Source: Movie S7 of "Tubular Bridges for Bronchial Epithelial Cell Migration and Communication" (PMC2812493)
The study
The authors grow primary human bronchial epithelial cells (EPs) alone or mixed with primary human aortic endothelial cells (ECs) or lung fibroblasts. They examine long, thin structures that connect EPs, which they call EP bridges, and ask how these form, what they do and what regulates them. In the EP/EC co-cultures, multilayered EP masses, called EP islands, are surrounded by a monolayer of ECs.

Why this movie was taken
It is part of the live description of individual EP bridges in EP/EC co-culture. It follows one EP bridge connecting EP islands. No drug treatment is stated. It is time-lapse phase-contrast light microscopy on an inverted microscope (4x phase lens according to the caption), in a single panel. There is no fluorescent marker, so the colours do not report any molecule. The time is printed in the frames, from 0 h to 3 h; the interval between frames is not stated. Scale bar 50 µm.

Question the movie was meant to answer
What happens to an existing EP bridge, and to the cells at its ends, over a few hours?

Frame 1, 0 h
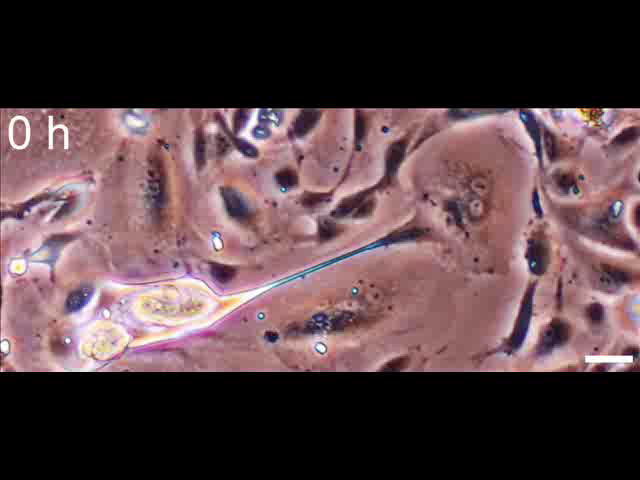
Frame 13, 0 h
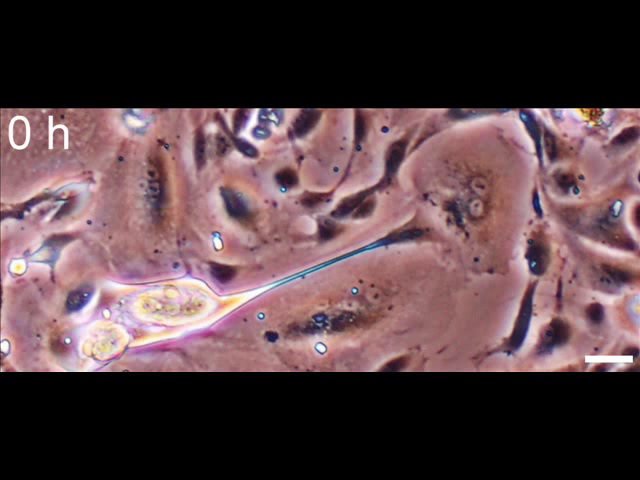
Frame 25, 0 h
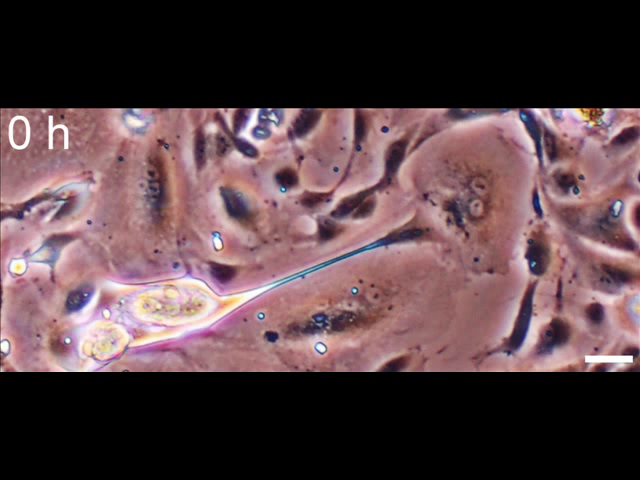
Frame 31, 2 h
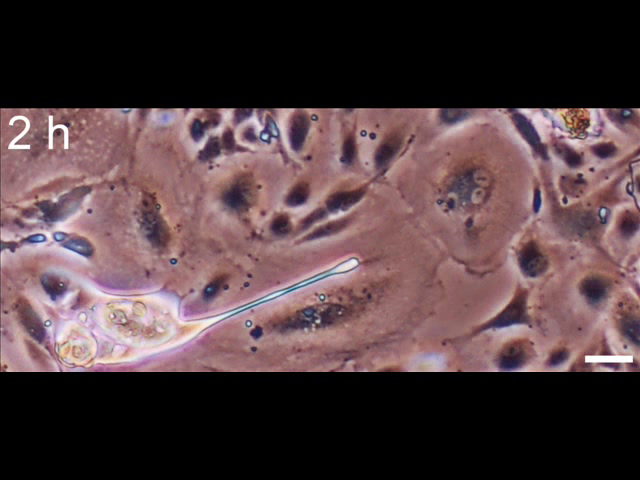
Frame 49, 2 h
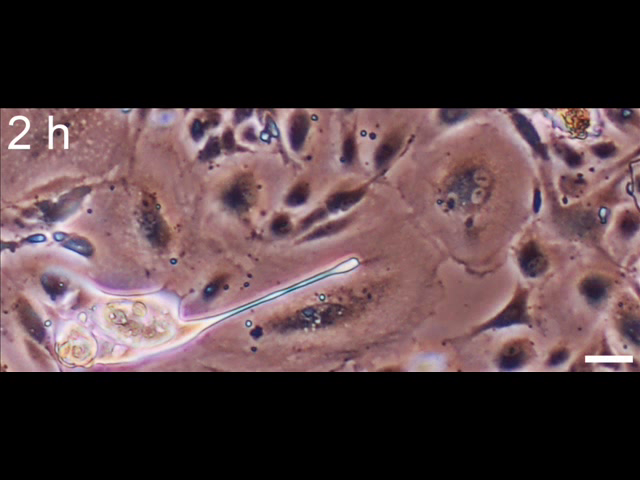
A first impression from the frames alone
Detached bridge thickens more than its shortening seems to explain. Seen: at 0 h the distal bridge is a thin, mostly phase-dark line. At 2 h the strand is visibly wider along most of its length, with a bright core, dark rims and a knob about 10 µm wide, although it shortened by only about 30 µm of more than 200 µm. Inference: a cylinder of constant volume shortened by about 13% should widen by only about 7%, and by eye the widening is much larger. Possible sources are cytoplasm flowing in from the epithelial group, cytoplasm from the flared foot, or a flat adherent ribbon rounding into a cylinder after release. The last would mean the bridge was partly stuck to the monolayer along its length, not only at its ends. Halos make width unreliable.

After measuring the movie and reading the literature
A released cell bridge gets fatter, mostly distally
In the one bridge that could be measured, after its far end let go the far half of the strand looked about 40-50% wider while the part near its root hardly changed, which is more than the small shortening predicts, but where the extra material came from was not seen.

This rests on one released bridge, one image before and one after. No other movie opened shows a free-ended strand (0 of 5), so repetition is untested, and no test of mechanism is possible with these images.

At 0 h the bridge leaves a bright cone on the epithelial mass, runs as a taut thin line and ends in a dark flared foot on the monolayer. At 2 h the foot is gone, a faint streak marks its place, and the strand ends in a bright knob.

The reader's 'wider along most of its length' needs narrowing. The third nearest the root did not measurably widen (ratio 1.04, 0.98-1.15). The middle third widened by 24% and the distal third by 37%, or 50% with the first edge rule. Total length fell 14%, but the shaft itself only 6-7%, which predicts 3-8% widening. Blurring the 0 h image enough to copy the 2 h distal width would leave flanks 2.5 px broad; the real ones are 1.0 px. Debris spheres did not widen. Blur is therefore excluded, but a shift of phase-contrast edges because the strand changed height is not. The dark-to-bright change is not a width change.

Cause is inference. The pattern, strongest beside the lost foot and absent near the root, fits redistribution: foot material goes into the knob and distal shaft, with some from the narrowing cone. A rough budget closes if the foot averaged 5-7 um thick, or 7-9 um if the cone's loss is not real. Foot thickness is unknown, so inflow from the island may be needed and is not excluded. Against inflow, the shaft nearest the island did not thicken.

Constant volume is itself a doubtful yardstick: in Movie S1 a bridge held at both ends shortened about threefold without thickening. In Movie S4 an extending strand thinned, and in Fig S2 a bridge lengthened to over a millimetre.

The ribbon idea fares worst: rounding a strip should narrow it from above, and the paper shows and states that bridges hover over the endothelial layer, although fish nanotubes have been found flattened.

The paper uses the movie only to say that bridges may be destroyed by retraction; I found no mention of thickening and no figure of this bridge among those opened. Bulb-ended retraction of a cell process is familiar. What is left is a modest, unreplicated measurement.

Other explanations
1. NET INFLOW from the epithelial island, about 20%. For: foot may have been too thin to supply everything; bridges carry moving material (paper Fig 3A); there is a swelling about halfway along the shaft. Against: the proximal shaft, nearest the source, did not widen (1.04, 0.98-1.15), and the root narrowed. Not excluded.

2. OPTICAL change (height of strand, phase inversion), about 20% as main cause. For: core brightness falls toward the tip at 0 h, and flanks there are slightly softer than at 2 h; width is near the lens limit. Against: blur would have to be about 2 px and leave flanks 2.5 times broader than those seen; spheres and global sharpness unchanged; three channels agree. Blur is excluded; a phase-contrast edge shift from height is not.

3. FLAT ADHERENT RIBBON rounding up, about 5% for the shaft. For: would explain dark to bright. Against: rounding narrows the top view; the paper's Fig 1L section and text show bridges hovering over the endothelial layer, though that is another bridge. Likely for the foot only.

Remaining about 5%: other, for example hydration swelling or contraction.

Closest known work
Nearest paper opened, besides the source: PMC13247071 (passages), phase imaging of fish keratocyte nanotubes before they snap. Same: label-free thickness of epithelial bridges that break. Differs: 0.1-0.9 um tubes; measures thickness up to rupture, and no thickening of a released stub in the passages read. It reports flattened rather than cylindrical nanotubes, which lends some general support to the ribbon rival.
PMC2812493 (opened): same movie, retraction and elastic bridges; no thickening in the passages read.
Not opened, abstract openings only: PMC6391022 (blebs fill by redistribution of cytoplasm), PMC9551289 (nanotube mechanics), PMC7018976 (beaded nanotubes).
Left as new: the measurement that one released epithelial bridge widened distally by 37-50% with little proximal change. Bulb-ended retraction of cell processes is established knowledge.

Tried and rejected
Rim-to-rim spacing (ratio up to 1.7) rejected because rims merge in the distal 0 h shaft. Core brightness rejected as a width proxy. Blur as cause tested and rejected. Failed green-channel edges (8-12 px at 116-132 px) were included in the green median but not used for local values; red and blue medians agree. S1 3 h endpoints first fell inside cells (173 px) and were remeasured (88 px). S3 rejected as a second release case because no strand remains.

